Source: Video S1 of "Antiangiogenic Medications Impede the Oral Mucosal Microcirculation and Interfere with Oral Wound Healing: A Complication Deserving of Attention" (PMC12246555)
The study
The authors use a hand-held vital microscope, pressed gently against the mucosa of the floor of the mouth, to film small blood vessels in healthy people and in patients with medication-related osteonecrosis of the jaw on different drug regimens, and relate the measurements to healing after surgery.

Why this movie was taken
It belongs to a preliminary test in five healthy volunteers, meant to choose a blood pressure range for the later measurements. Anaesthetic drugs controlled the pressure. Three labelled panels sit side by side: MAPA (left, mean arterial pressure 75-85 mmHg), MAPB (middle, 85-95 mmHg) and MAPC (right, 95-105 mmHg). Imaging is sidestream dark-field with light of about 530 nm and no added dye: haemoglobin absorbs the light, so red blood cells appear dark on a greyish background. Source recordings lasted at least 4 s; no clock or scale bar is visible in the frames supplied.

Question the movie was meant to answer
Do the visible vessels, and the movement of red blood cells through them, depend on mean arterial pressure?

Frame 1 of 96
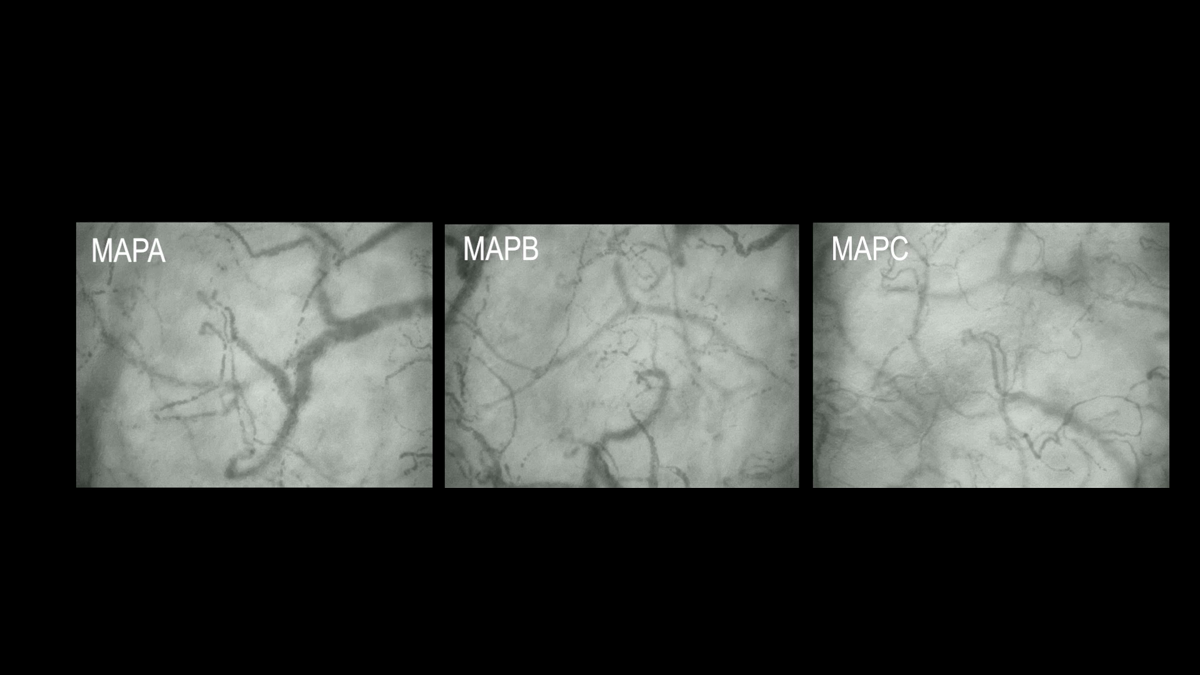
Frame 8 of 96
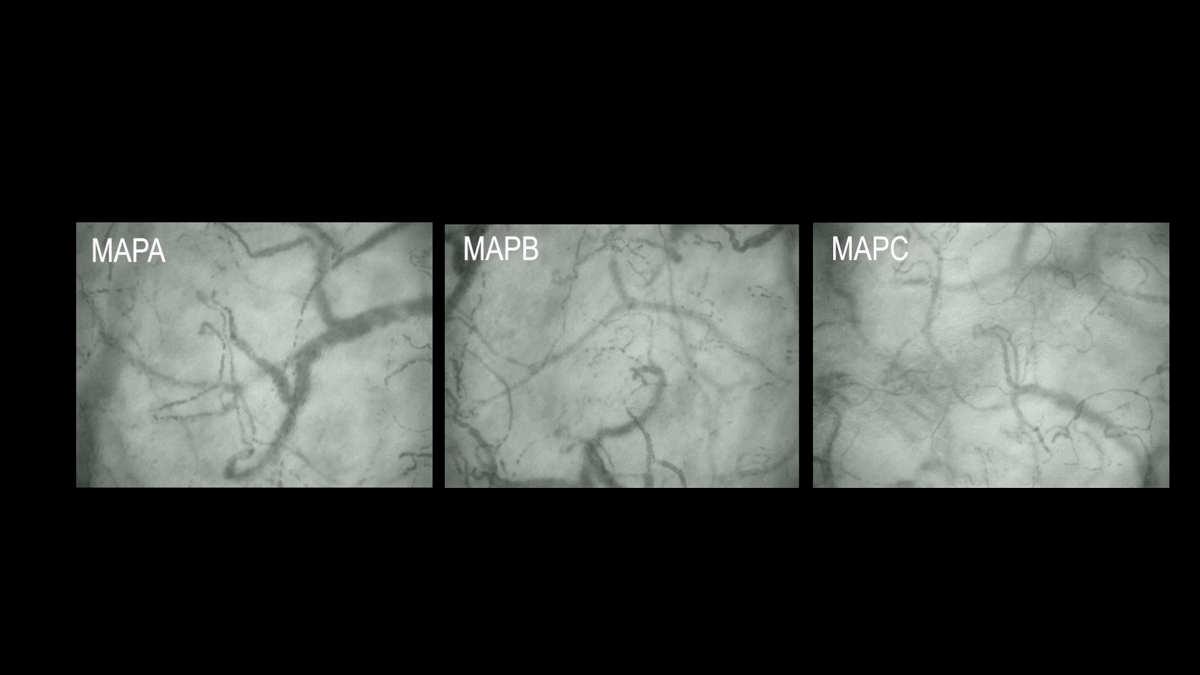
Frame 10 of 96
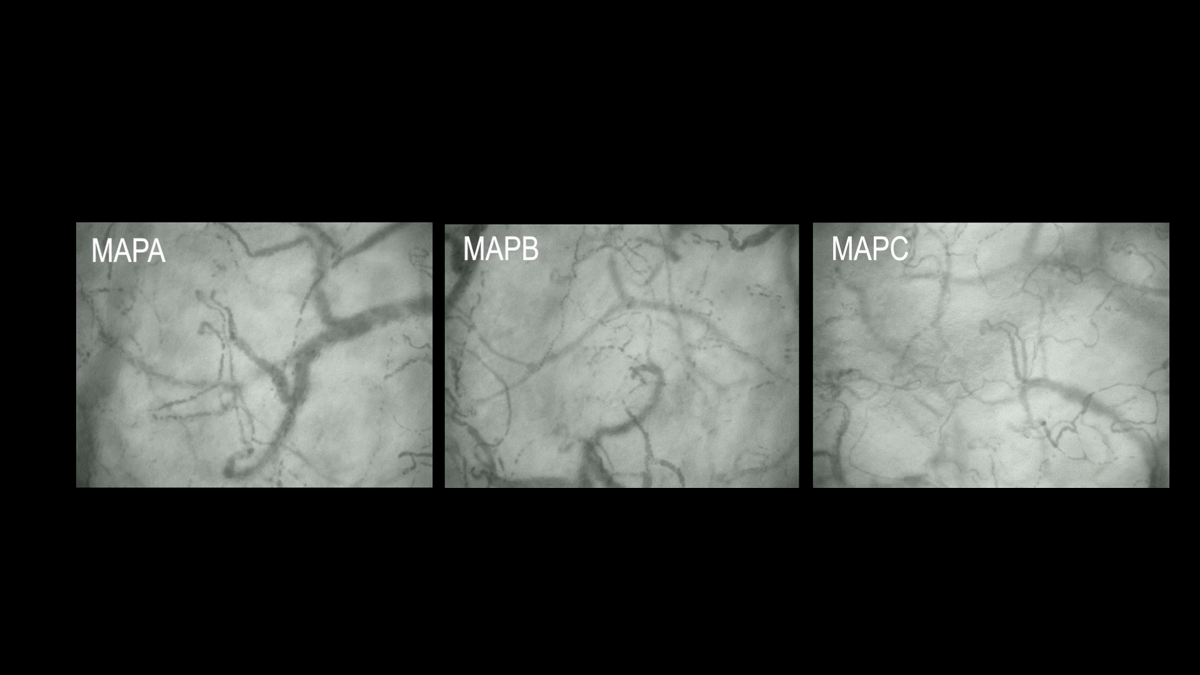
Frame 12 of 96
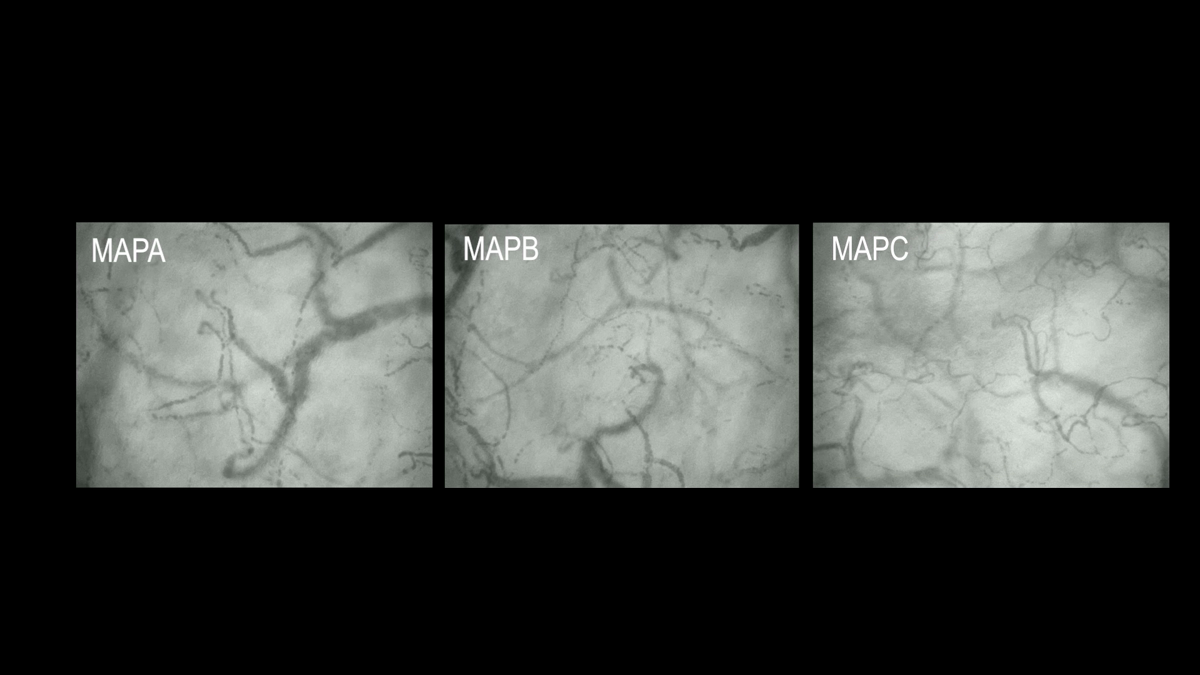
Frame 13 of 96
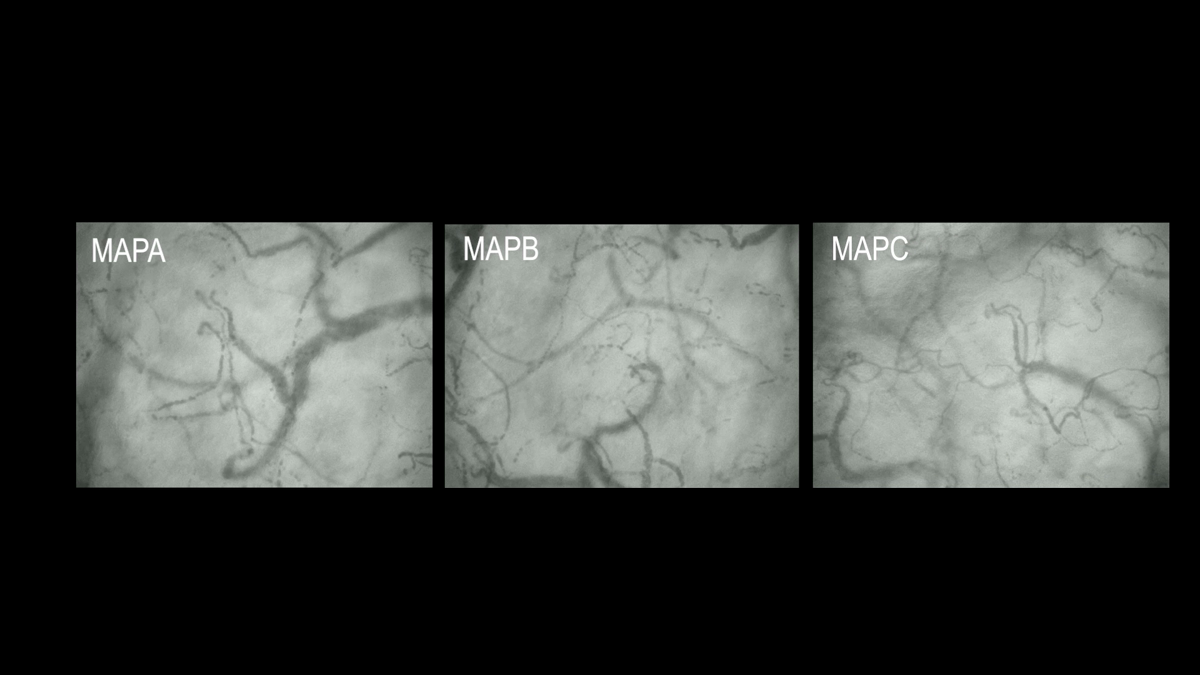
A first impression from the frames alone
Venular blood is repeatedly pushed backward on a near-regular rhythm while an adjacent capillary stays stalled. The notes place backward pushes near frames 4, 23, 42, 60 and 79, with net drift of roughly four trunk widths toward the undivided end. The beads beside the trunk keep their places throughout. Rhythmic retrograde movement in a small venule is not explained by the background. Possible causes are a pulse transmitted backward from larger veins, arterial pulsation squeezing the tissue under the probe, or probe-hand motion. The neighbouring cells' failure to oscillate suggests their capillary is blocked or has little pressure difference across it. If outflow is partly compressed, the lowest-pressure bed would be the most vulnerable, so the apparent pressure effect could really be an interaction between pressure and probe force. The whole panel jumps near frame 60, so that event is weaker evidence.

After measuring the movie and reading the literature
Regular backflow in a mouth venule under a probe
In the lowest-pressure panel, blood in one small mouth vessel steps backward five times on a regular, probably heartbeat rhythm while cells in one neighbouring capillary rock and return; guidelines already describe such backflow as a sign of a probe pressed too hard, but probe force was not recorded here.

The cause cannot be tested here: the files hold no clock, ECG, probe force or lifted-probe clip. What can be tested is the movement.

Blood in one converging MAPA trunk does go backward inside the vessel. After stabilisation, a space-time plot shows a saw-tooth: slow drift toward the undivided end, cut by abrupt backward steps. Five of five episodes, starting at frames 4, 23, 42, 60 and 79, are 18 or 19 frames apart. Each takes mid-trunk blood back about 10 px, against net drainage of 70 px. The right segment missed the one at 60. The whole field is quiet at four of five; at 60 it jumps 1.8 px, much less than the blood. Frames are not reordered, though some seem to have been dropped.

The other half of the observation is wrong. The beads in the capillary alongside shift 2 to 3 px, about one red-cell length, at all five pushes and return. Of six beads tracked singly only three were usable; these followed in 13 of 15 cases and ended 1.5 to 3.5 px ahead. Tissue windows moved under 0.3 px in 33 of 36 readings, but none lies beside the beads at their exact depth. The capillary is thus pressure-coupled with almost no net flow; a block at one end is not excluded.

A cardiac rhythm is likely, not shown: the cycle is 0.78 s if 96 frames last 4 s. Of eight other vessels measured, three never step back. Two MAPB vessels do, by 1-3 px on a 19-frame cycle, but near whole-field changes. That favours a heartbeat and speaks against an effect limited to low pressure.

The paper passages read do not mention backflow, and its Fig. 1A paints both vessels as perfused. The phenomenon has a known counterpart. The 2007 consensus names alternating or backward flow in venules over 30 µm as a result of excess probe pressure, and image scoring treats reversal as an artefact. This vessel is about 36-43 µm wide by the figure's scale bar. I favour outflow impeded by the probe (60%) over a pulse sent back from larger veins (25%). The slight, non-significant widening after pushes does not decide between them, and speaks mildly against simple squeezing.

What remains new is small: regular timing and a synchronously rocking capillary, in one field. By published quality criteria the clip might be downgraded. Whether that affects the paper's pressure comparison is untested. A lifted probe with ECG would settle the cause.

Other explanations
1. Pulse transmitted backward from larger veins, or raised venous pressure under anaesthesia, without probe pressure: 25%. For: backward displacement grows toward the outflow end; width after minus before push is +0.23 to +0.27 px. Against: widening is not significant (p 0.06 and 0.11), and backward displacement scales with local forward drift. Not separable from the main explanation here.
2. Arterial pulsation squeezing tissue against the probe: about 5%. For: MAPB tissue shifts on the same cycle. Against: squeezing should narrow the vessel, none seen (weak).
3. Hand motion or stabilisation error: about 3%. For: the field jumps at 1 of 5 pushes. Against: 4 of 5 have no unusual field step; blood and tissue steps differ many-fold.
4. Reordered or looped frames: about 1%.
5. Ventilator rhythm: about 3%; needs a playback several times slower than real time. 
6. Capillary blocked, as the first reader suggested: not shown. It responds to 5 of 5 pushes, so it is open to pressure at one end at least; a downstream block with compliance is not excluded. Relative sliding of tissue layers at the bead depth is also not fully excluded, because no fixed landmark lies beside the beads at that depth.

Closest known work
Nearest: PMC2556744 (opened at relevant passages). Same: backward or alternating flow in sublingual venules over 30 µm, attributed to excess probe pressure. Left as new: the regular timing of five steps and the synchronous rocking of one capillary, neither found in the passages read.
PMC8084773 (opened at scoring table): reversal of flow scored as an obvious pressure artefact; PMC4722634 (opened) has the same table, cut off before that word in my extract.
PMC2915944 (opened): stopped or slowed venular flow at about 0.25 N hand-held; no reversal in the passages read.
PMC8298457 (opened): retrograde pulsatile flow in vortex veins of the eye (14 of 76 eyes with pulsatile flow); different bed, congestion, no probe.
PMC3750825 (abstract only): high central venous pressure and poorer microcirculatory flow in sepsis.

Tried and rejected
Whole-field motion: weak correlation, a check. Reordered frames: checks. Static beads: refuted, checks. Bead tracking by minima: 3 of 6 tracks jumped or merged. Width change at pushes: not significant, opposite in sign to squeezing. Right-trunk push 60: missed by tracker. S2 stabilisation failed at first because of 24 black tail frames; two traced paths also lay partly off their vessels. MAPC gave no trackable flow texture. No lifted-probe, ECG or force test is possible with these files.

